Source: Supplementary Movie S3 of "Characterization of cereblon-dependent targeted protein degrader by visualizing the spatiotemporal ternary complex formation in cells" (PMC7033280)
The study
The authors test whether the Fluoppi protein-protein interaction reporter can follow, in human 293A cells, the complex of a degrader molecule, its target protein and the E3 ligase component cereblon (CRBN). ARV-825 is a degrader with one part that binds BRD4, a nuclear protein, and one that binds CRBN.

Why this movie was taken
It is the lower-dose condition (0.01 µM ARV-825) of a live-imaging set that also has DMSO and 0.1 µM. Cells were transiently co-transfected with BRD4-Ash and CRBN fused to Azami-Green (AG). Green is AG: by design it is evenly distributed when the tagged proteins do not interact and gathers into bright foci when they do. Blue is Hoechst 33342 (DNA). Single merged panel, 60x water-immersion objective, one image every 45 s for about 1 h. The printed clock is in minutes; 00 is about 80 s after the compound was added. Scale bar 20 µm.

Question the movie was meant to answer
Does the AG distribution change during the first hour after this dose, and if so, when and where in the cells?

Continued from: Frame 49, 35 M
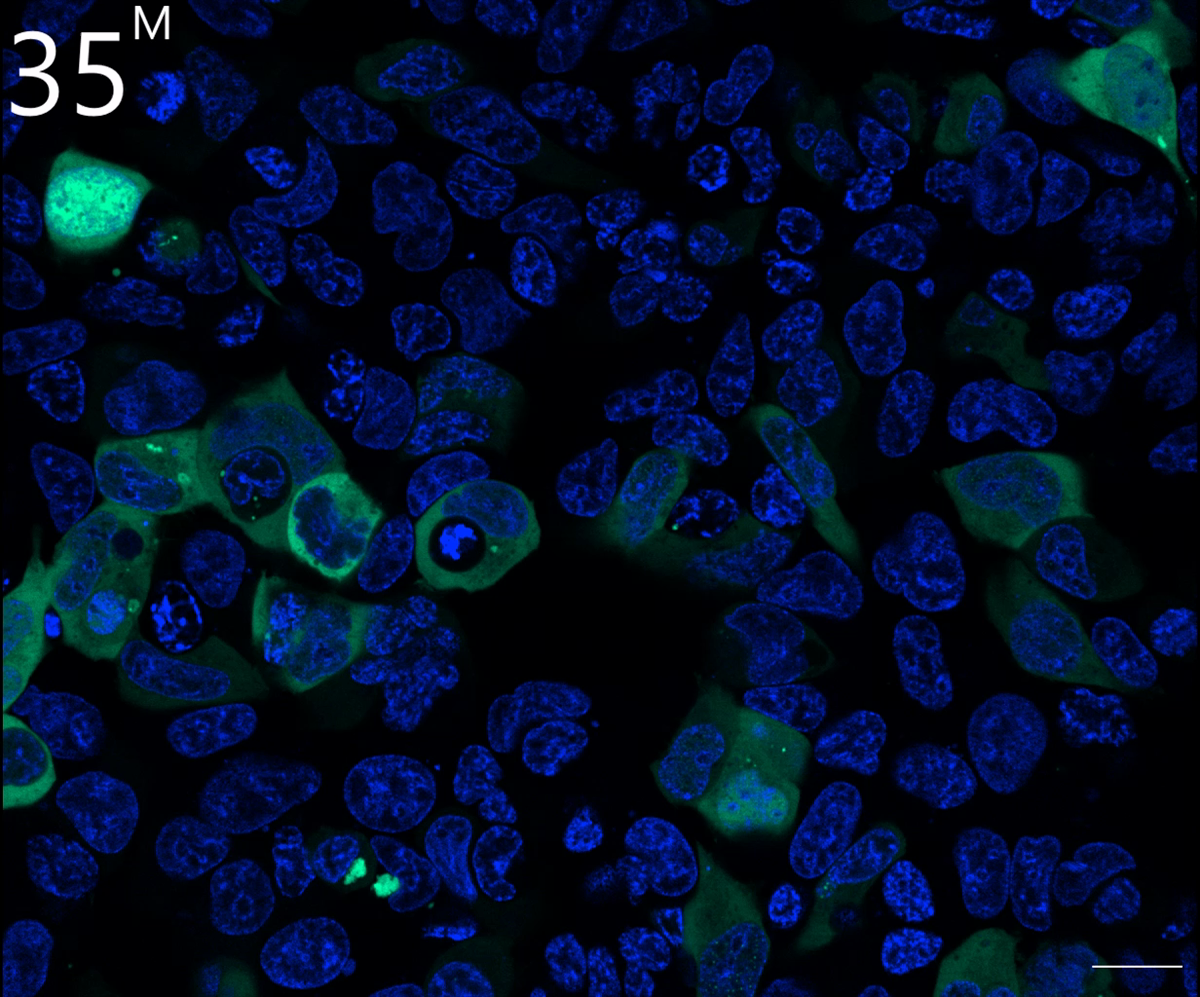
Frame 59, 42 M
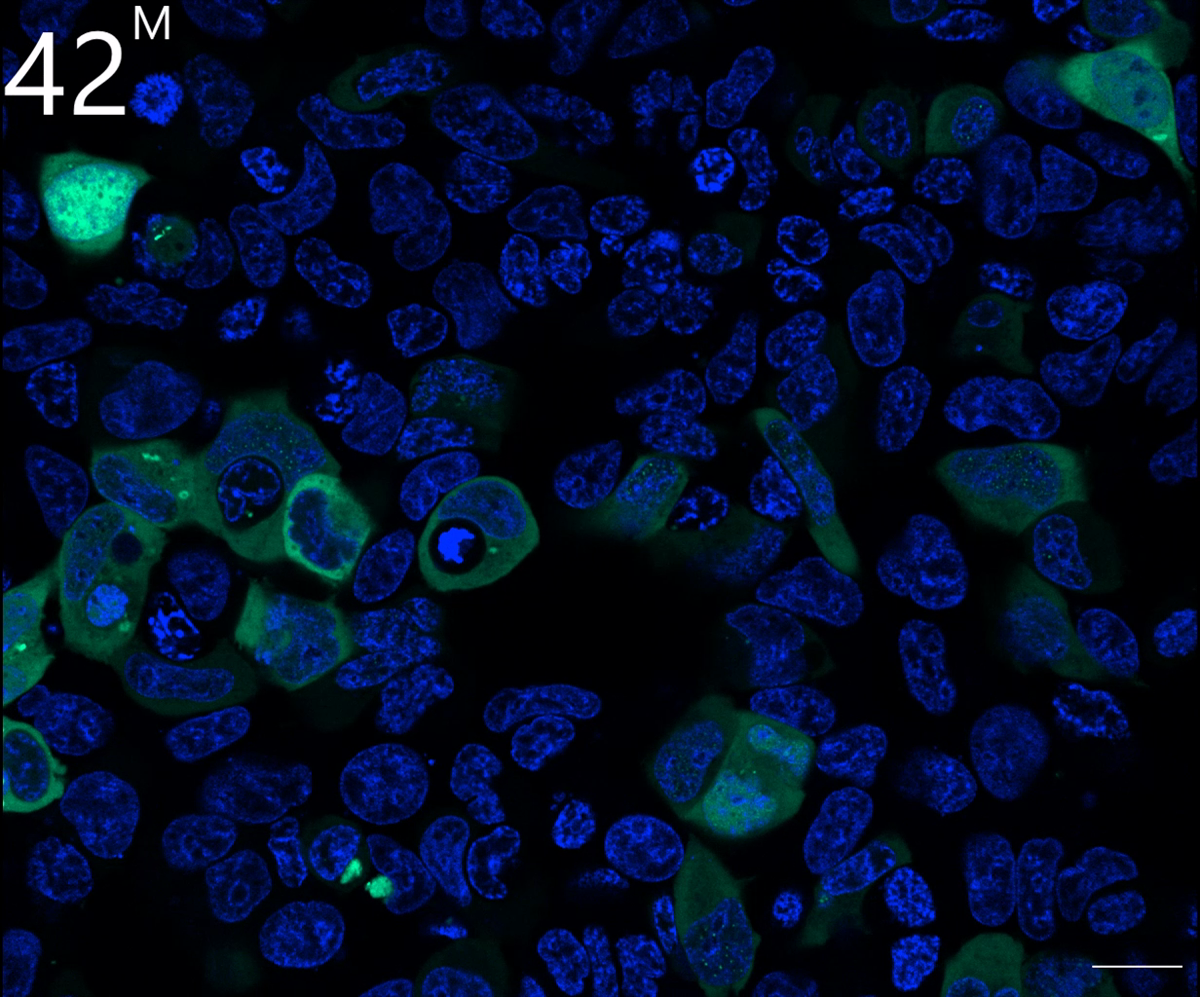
Nuclear CRBN-AG foci spread and brighten about 43 minutes into treatment. The left ring nucleus, the left nucleus of the pair below and the broad cell on the right now hold two to three times as many detectable puncta as at 35 M, and the upper vacuolated cell's nucleus is dotted with them. The right ring cell (from about 41 M), a small cell near the bright one at the upper right and the dim neighbour of the broad cell join in. Continued build-up of ARV-825-bridged CRBN-AG and BRD4-Ash could produce this as more nuclear pairs crosslink. The scattered, small foci suggest many local nucleation sites rather than one large aggregate.

The brighter cell of the pair shows a second AG-rich nucleus from about 39 M, and both nuclei turn from smooth to finely grained, consistent with condensation even where nuclear CRBN-AG is already abundant. The cell beneath the pair keeps its well-separated foci.

The engulfing cell and its bright-rimmed neighbour still lack clear nuclear foci, and the lower vacuolated cell shows only faint graininess, perhaps because they contain little BRD4-Ash.

Some cytoplasmic AG structures in the left-hand cluster are hollow rings, favouring vesicles over condensed complexes for those.

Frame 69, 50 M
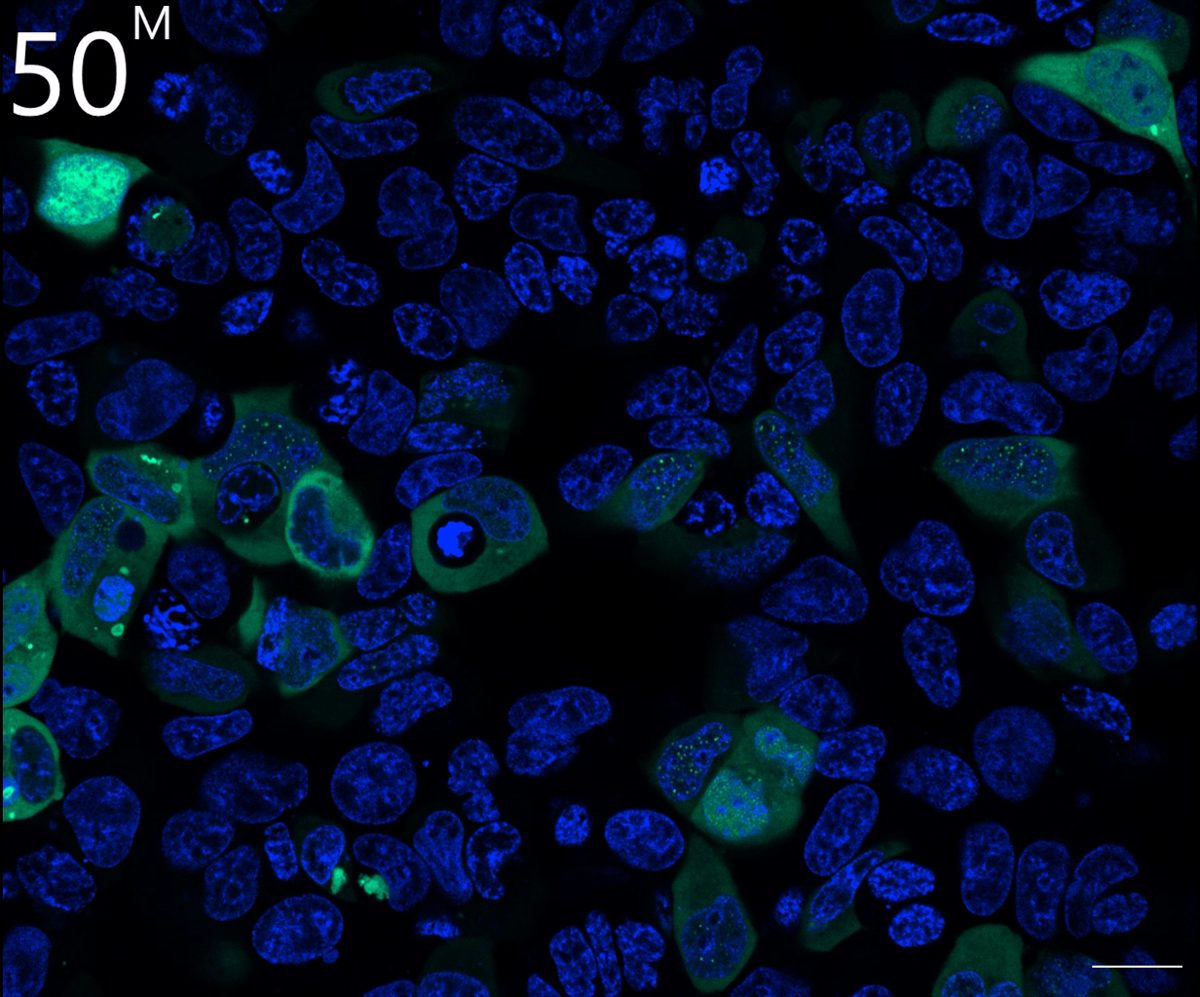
Drug-bridged CRBN-AG and BRD4-Ash now appear to be building larger nuclear assemblies, about 51 minutes into treatment. In the left ring cell the number of foci levels off at about 20 while their peak contrast more than doubles, so existing foci are gaining AG rather than new ones merely being added. The upper vacuolated cell, the right ring cell, the left nucleus of the pair below and the broad cell on the right show the same brighter, better-separated foci. They dim around 45 M, when focus probably slips, but are distinct again from about 46 M. Recruitment and fusion could both cause the growth; these frames cannot distinguish them.

The response is still spreading: the lower vacuolated cell gains many fine nuclear puncta, the brighter nuclei of the pair become densely punctate, and faint puncta begin over the nucleus of the engulfing cell. Its bright-rimmed neighbour shows no change, consistent with unequal BRD4-Ash expression. The cell beneath the pair, the earliest responder, now shows fewer foci, through a focus shift or real loss.

Diffuse cytoplasmic AG persists, so much CRBN-AG remains unassembled. In the left-hand cluster a cytoplasmic ring has become a solid bright clump and older patches brighten, so some cytoplasmic deposits also grow; whether they contain drug complexes is unclear.

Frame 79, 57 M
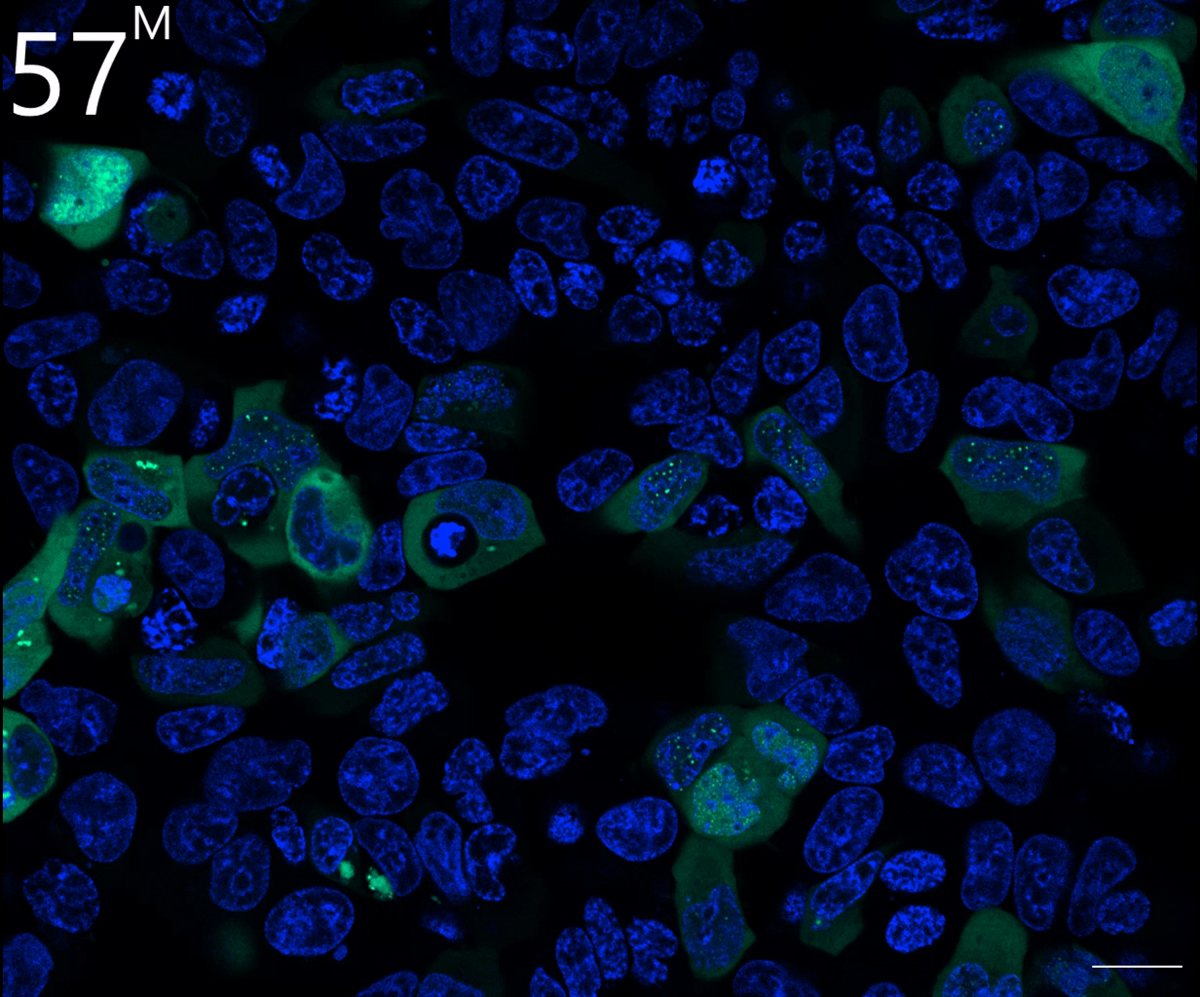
Nuclear BRD4-Ash and CRBN-AG assemblies are consolidating about 58 minutes into ARV-825 treatment. The two ring cells, the upper vacuolated cell, the left nucleus of the pair and the broad cell on the right keep discrete AG foci over their nuclei, many now brighter. In the left ring cell their number is steady at about 20 while they still gain contrast. The lower vacuolated cell has moved from fine puncta to clear foci, and the cell with bright cytoplasmic patches gains many fine nuclear puncta from about 51–54 M, so cells reach each stage at different times. Foci may grow by recruiting more complexes or by fusing; I see no merger that would decide between them.

The foci persist in most responders, so any BRD4-Ash degradation has not yet removed enough to dissolve them, perhaps because overexpression supplies an excess. The cell beneath the pair is the exception: its early foci continue to fade to a few. Focus drift is the simplest explanation, but local disassembly or degradation cannot be excluded. BRD4-Ash itself remains unseen.

Much CRBN-AG is still diffuse in the cytoplasm. The engulfing cell has only faint nuclear puncta and its bright-rimmed neighbour none that are clear. The rounded cell's AG rod dims to a streak at the cell's edge while the old clumps remain, so neither tracks the nuclear response.

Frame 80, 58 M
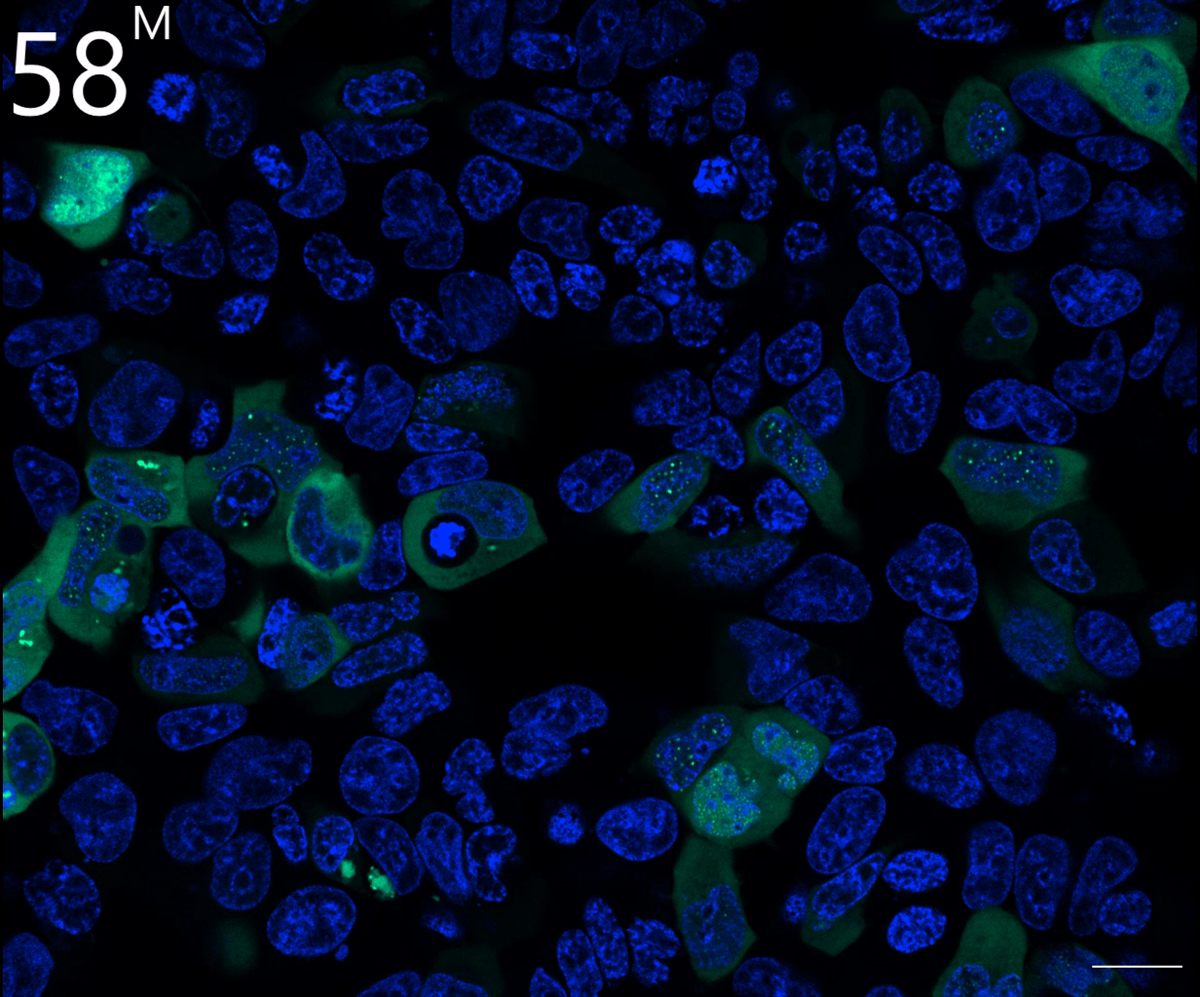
Drug-bridged BRD4-Ash and CRBN-AG assemblies hold steady over this last minute, about 59 minutes into treatment. The same AG foci persist over nuclei in the ring cells, both vacuolated cells, the left cell of the pair and the broad cell on the right. Small brightness differences are no larger than focus flicker, so I see no clear new growth, fusion or dissolution. Fine puncta also show over the nucleus of the cell with the bright cytoplasmic patches and, more faintly, over that of the engulfing cell, while its bright-rimmed neighbour still lacks distinct nuclear foci. Only a few foci remain in the cell beneath the pair.

Over the hour, then, CRBN-AG goes from dispersed to punctate mainly in nuclei, first from about 30–33 M, widely by 40 M, and only in some expressing cells. The delay probably reflects slow accumulation of bridged complexes at this dose. Attributing the foci to ARV-825 rests on comparison with vehicle-treated cells, which this movie alone cannot supply.

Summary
ARV-825 should tether BRD4-Ash to CRBN-AG. Because AG is a tetramer and Ash self-assembles, enough tethered pairs crosslink into foci, making the complex visible; in other Fluoppi work such foci behave as liquid-like droplets (PMC5390312). For about the first half hour, CRBN-AG stays mostly dispersed in the cytoplasm and dimmer over most nuclei. The sparse cytoplasmic specks, rods and clumps are partly present from the first frame and come and go with focus, so they are poor evidence of drug action, although a few cytoplasmic deposits do brighten late. Fine AG puncta first appear over the nucleus of the cell beneath the pair at about 30–33 M, then over several other nuclei by 35 M. By 42 M they are widespread, and by 50 M brighter and better separated; in the left ring cell their number then stays near 20 while contrast keeps rising. Later cells, including the lower vacuolated cell, reach this stage by 57 M. Foci persist in most responders to 58 M while much cytoplasmic CRBN-AG remains diffuse; in the earliest responder they thin out, probably through focus drift. The lag probably reflects slow accumulation of nuclear complexes towards a crosslinking threshold at low dose. BRD4-Ash itself is unseen, so degradation cannot be judged.

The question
Yes: AG changes from dispersed to punctate within the hour, mainly over nuclei and only in some expressing cells. Nuclei of the ring cells, both vacuolated cells and the broad cell on the right lack clear foci at 00, 12 and 27 M but hold them at 50 and 58 M. The first nuclear foci show from about 30–33 M, roughly 32–34 minutes after compound addition, and the share of AG-positive nuclei with at least five detected puncta rises from about 6% just before to about half at 42 M and 64% at the end. In the companion DMSO movie this share stays flat at a 9–19% detection background, with no such foci by eye. In the 0.1 µM movie it reaches about half by 5–8 M and levels off by about 13 M. The comparison supports ARV-825 as the cause and a faster response at higher dose, though each condition is one field. Exact onset per cell stays approximate because focus drifts.

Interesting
First, some AG-expressing cells enclose Hoechst-stained nuclei or condensed DNA in AG-free vacuoles, already at 00 M, beside a crescent-shaped host nucleus, as in entosis (PMC10907354). Similar cells occur in the DMSO movie, so this is not a drug effect. I am fairly confident of cell-in-cell structures, less of the mechanism. Membrane, LC3 and LAMP1 markers, with ROCK inhibition, would test it.

Second, response does not follow AG brightness: the bright-rimmed cell gains no clear nuclear foci although its nuclear AG signal is at least as bright as that of responders, while the earliest responder has dim nuclear AG. Out-of-focus haze may inflate the former, but unequal BRD4-Ash is a better guess than scarce nuclear CRBN-AG. Staining BRD4-Ash after imaging and relating both proteins to focus onset per cell would test it.

Third, nuclear foci become brighter at nearly constant number between 42 and 58 M in the best-followed nucleus, which suggests recruitment into existing foci, though fusion balanced by new foci could look the same. I am moderately sure of growth, given focus drift. Fast z-stacks and photobleaching would separate these, and washout with excess free CRBN or BRD4 ligand would test reversibility.

